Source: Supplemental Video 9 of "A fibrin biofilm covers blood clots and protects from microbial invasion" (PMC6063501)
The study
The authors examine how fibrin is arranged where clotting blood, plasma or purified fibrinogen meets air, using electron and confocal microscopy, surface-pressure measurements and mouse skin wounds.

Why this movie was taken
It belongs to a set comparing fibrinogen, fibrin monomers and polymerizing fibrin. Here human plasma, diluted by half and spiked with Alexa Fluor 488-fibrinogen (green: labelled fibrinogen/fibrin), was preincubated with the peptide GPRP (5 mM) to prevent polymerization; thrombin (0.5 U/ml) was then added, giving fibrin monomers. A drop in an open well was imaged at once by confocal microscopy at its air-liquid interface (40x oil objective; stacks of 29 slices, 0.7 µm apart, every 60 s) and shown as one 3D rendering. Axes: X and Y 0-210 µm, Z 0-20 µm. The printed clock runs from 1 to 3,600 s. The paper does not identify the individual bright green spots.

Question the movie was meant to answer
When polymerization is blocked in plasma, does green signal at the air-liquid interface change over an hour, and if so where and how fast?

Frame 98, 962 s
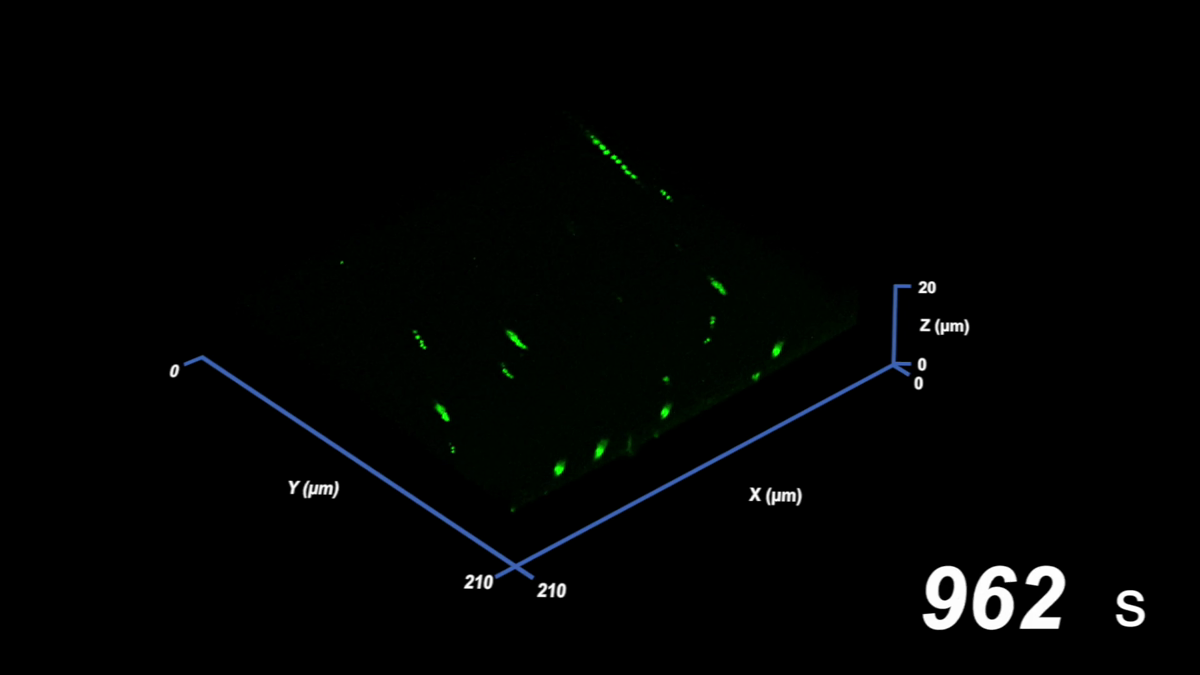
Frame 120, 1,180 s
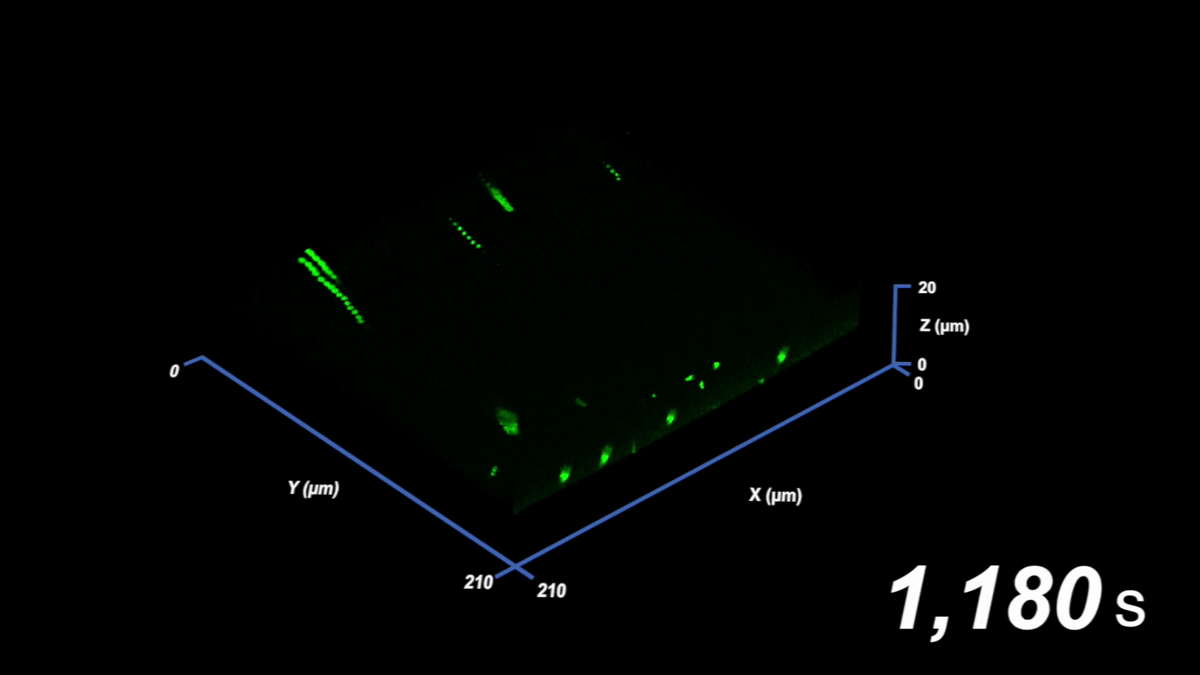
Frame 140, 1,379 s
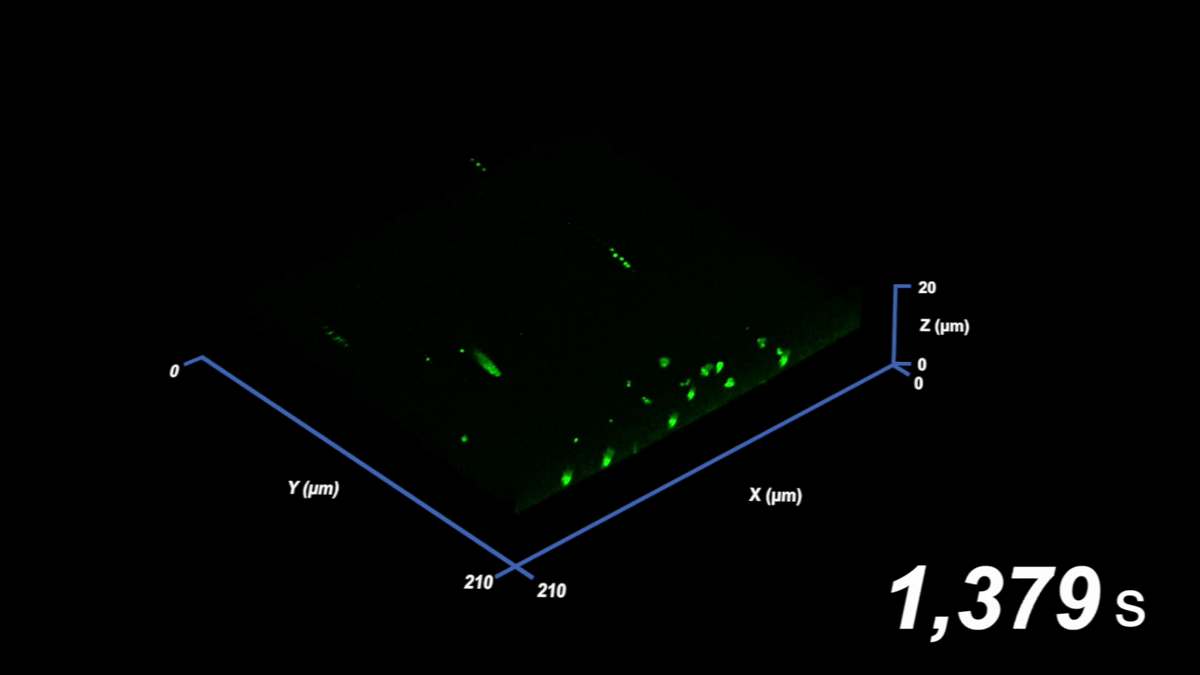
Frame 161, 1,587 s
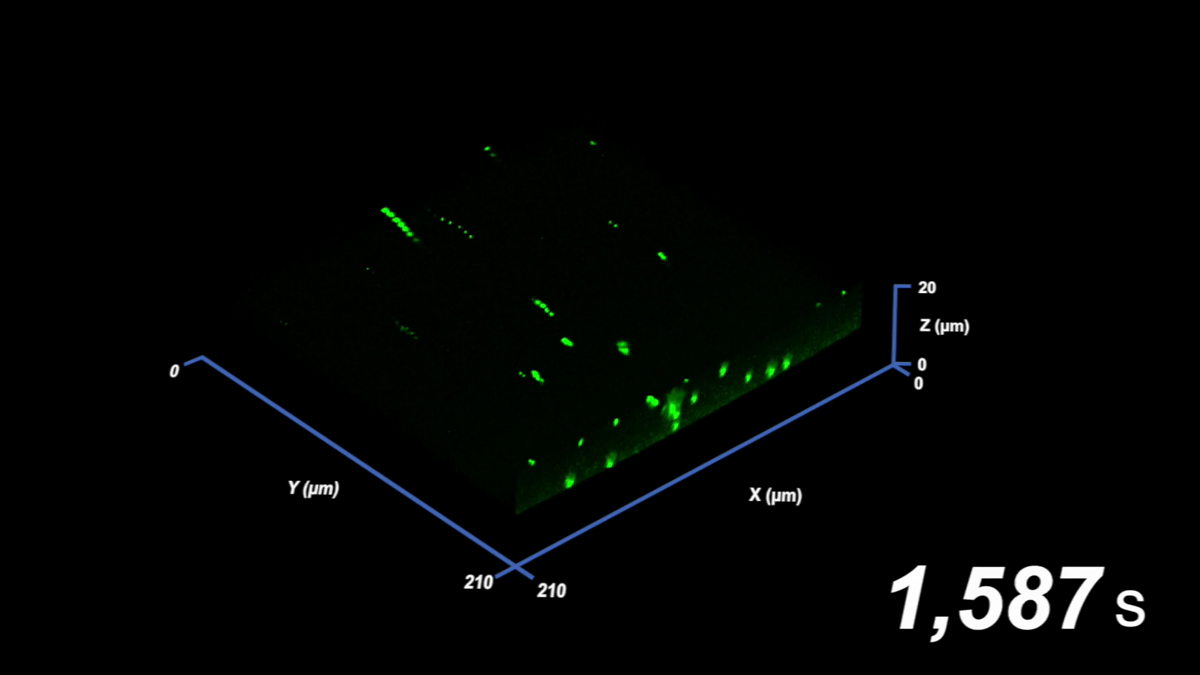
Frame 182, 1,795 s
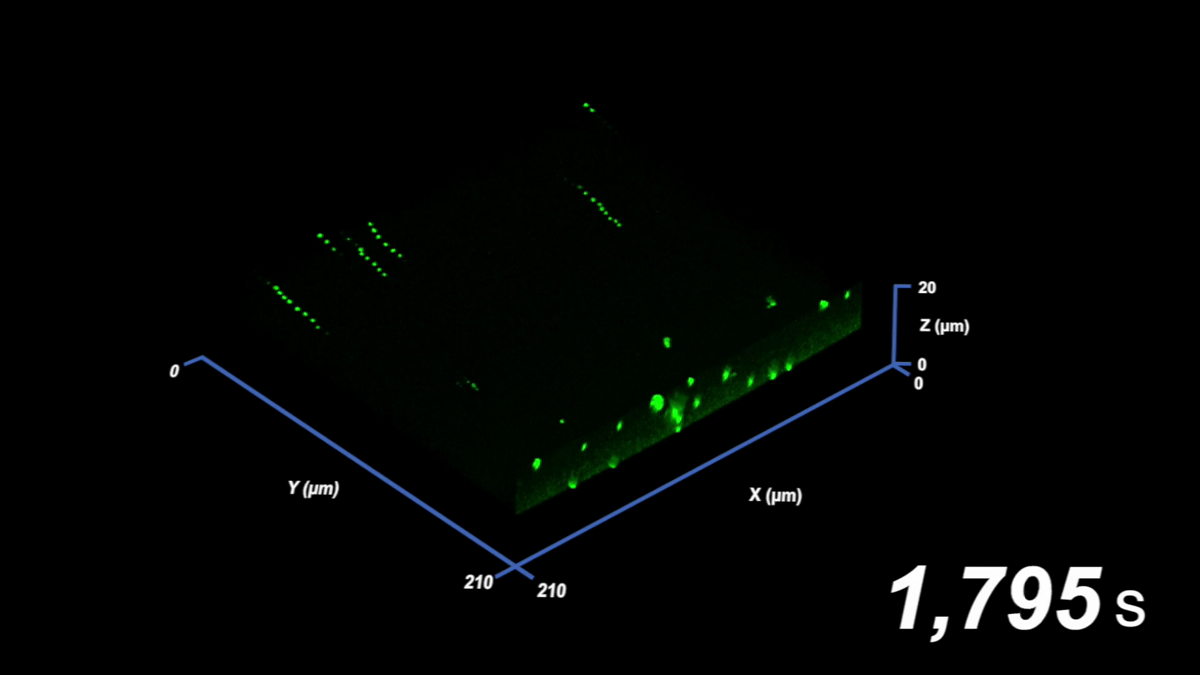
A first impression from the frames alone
A continuous labelled sheet forms without a gel or visible fibres beside it. Seen: diffuse label appears along the face at about 920-960 s, spans its width by about 1,800 s and covers nearly its full height by about 3,200 s. Particles beside it are still replaced from stack to stack at 3,600 s. Established: GPRP fills the holes that knob A needs, so normal protofibril assembly should be suppressed. Inference: forming the surface layer may not require the knob-hole bonds that build a clot, so film formation and gelation could be separable. Monomers, uncleaved fibrinogen, or weakly bonded oligomers concentrated at the surface could each make it. The label cannot tell these apart, and fibres finer than the resolution cannot be excluded.

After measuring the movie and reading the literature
Surface protein film forms without the plasma gelling
With fibrin polymerization hindered by a peptide, labelled clotting protein still builds a continuous layer where plasma meets air while particles in the plasma beside it keep moving; the source paper already shows and plots this layer.

The decisive tests, a knob-A plus knob-B block, humidity control and microscopy of the collected GPRP film, cannot be run from these files, so which molecules make the layer stays untested.

The observation itself holds. In Supplemental Video 9 the air-facing side of the drop gains a diffuse layer, from about 5 to 86 display units in an hour, while plasma beside it goes from about 5 to 10. The face is brighter than plasma in 26 of 26 stacks after half an hour. Growth is gradual: measurable at about 650-730 s and across the width by about 900 s, both earlier than the reader saw, and complete in height by about 3,200 s. The drop edge moves early, but the face keeps brightening after its foot has almost stopped.

The plasma shows no sign of setting. In the last third of the hour 1 of 286 plasma spots is refound in the next stack, close to chance, including the zone next to the face (0 of 42); spots on the face persist. The same test finds the networks in both clotting movies. Fibres too fine to see or too sparse to trap particles are not excluded.

The interpretation, that film formation can be separated from gelation, is only partly supported. For it: the fibrinogen-only movie (S6) forms a uniform face beside an ungelled liquid, and in clotting samples the sheet precedes the fibres. Against it: the purified GPRP movie (S7) fills with fixed aggregates, so the block can leak; plasma without thrombin (S8) has only a faint, particle-studded face; GPRP alone merely delayed aggregation in another study. So 2 of 4 unclotted movies show the separation cleanly. Evaporation at a pinned edge may add to the layer.

It is not new. The authors made this movie for this comparison, plotted sheet fluorescence for the three plasma conditions and printed stills of this one (Supplemental Figure 5). Their maxima, 3.3, 8.4 and 20.2, lead them to say polymerization enhances accumulation. They also show loss of the film without air contact, in clotting plasma.

What remains is small: the plasma beside the GPRP sheet stays mobile to the end in this one movie, which the passages read do not state, and the continued build-up sits awkwardly with a model that assigns multilayer growth to A-a knob-hole bonds.

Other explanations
The first is a possible contributor as well as a sole cause, so figures overlap with the 70%.
1. Incomplete block: residual oligomers or fine fibres at the surface. Seen for it: fixed aggregates in S7, weak sheet in S8 without thrombin, leaky GPRP. Against: no fixed bulk spots in S9, sheet in S6. About 50% that it contributes to S9; about 17% that it makes essentially all of it. Untested: electron microscopy of the film, added knob-B mimic.
2. Evaporation at a pinned drop edge. For: foot stays, top retreats, growth starts at the foot, plasma signal doubles late. Against: 9:1 ratio confined to the edge; film lost with Tween-20 in clotting plasma. About 35% as contributor, 6% alone. Untested: humidity control.
3. Rendering, focus or edge drift. Against: brightening continues after the foot stops; face spots stay pinned; plasma flat for most of the hour. About 3%.
4. Labelled aggregates landing on the face. Against: the median rises across the width. About 4% as main source in S9; it does fit S8 at 3,600 s.

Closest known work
PMC6063501 (source, opened): the nearest; same experiment, same sheet, n=3. What is left: that plasma spots beside the GPRP sheet keep being replaced to the end.
PMC7186824 (opened): double knob-mutant fibrinogen, or GPRP+GHRP, gives no association in solution; GPRP alone only delays aggregation. Same chemistry, no air interface in the passages read.
PMC10503960 (opened): clot-surface fibrin films tuned by adsorbing clotting factors on hydroxyapatite; clotting blood, no polymerization block in the passages read.
PMC6063499 (commentary on the source): tried, not available.
PMC8260279 (not opened; abstract only): soluble fibrin on solid surfaces by AFM.

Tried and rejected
Streak length and direction as a flow readout: similar in all thirds, but regions include face spill and slice timing is unknown. Rim width as thickness: profile base moves with the edge. Comparing brightness between movies: display scaling may differ, and S8 has a bulk haze that rises and fades to zero by about 3,200 s, unexplained. Searches for air-water fibrinogen layers and thrombin-free assembly found no closer open paper. My first count of S8 as a weak repeat was too generous and is now "unclear".

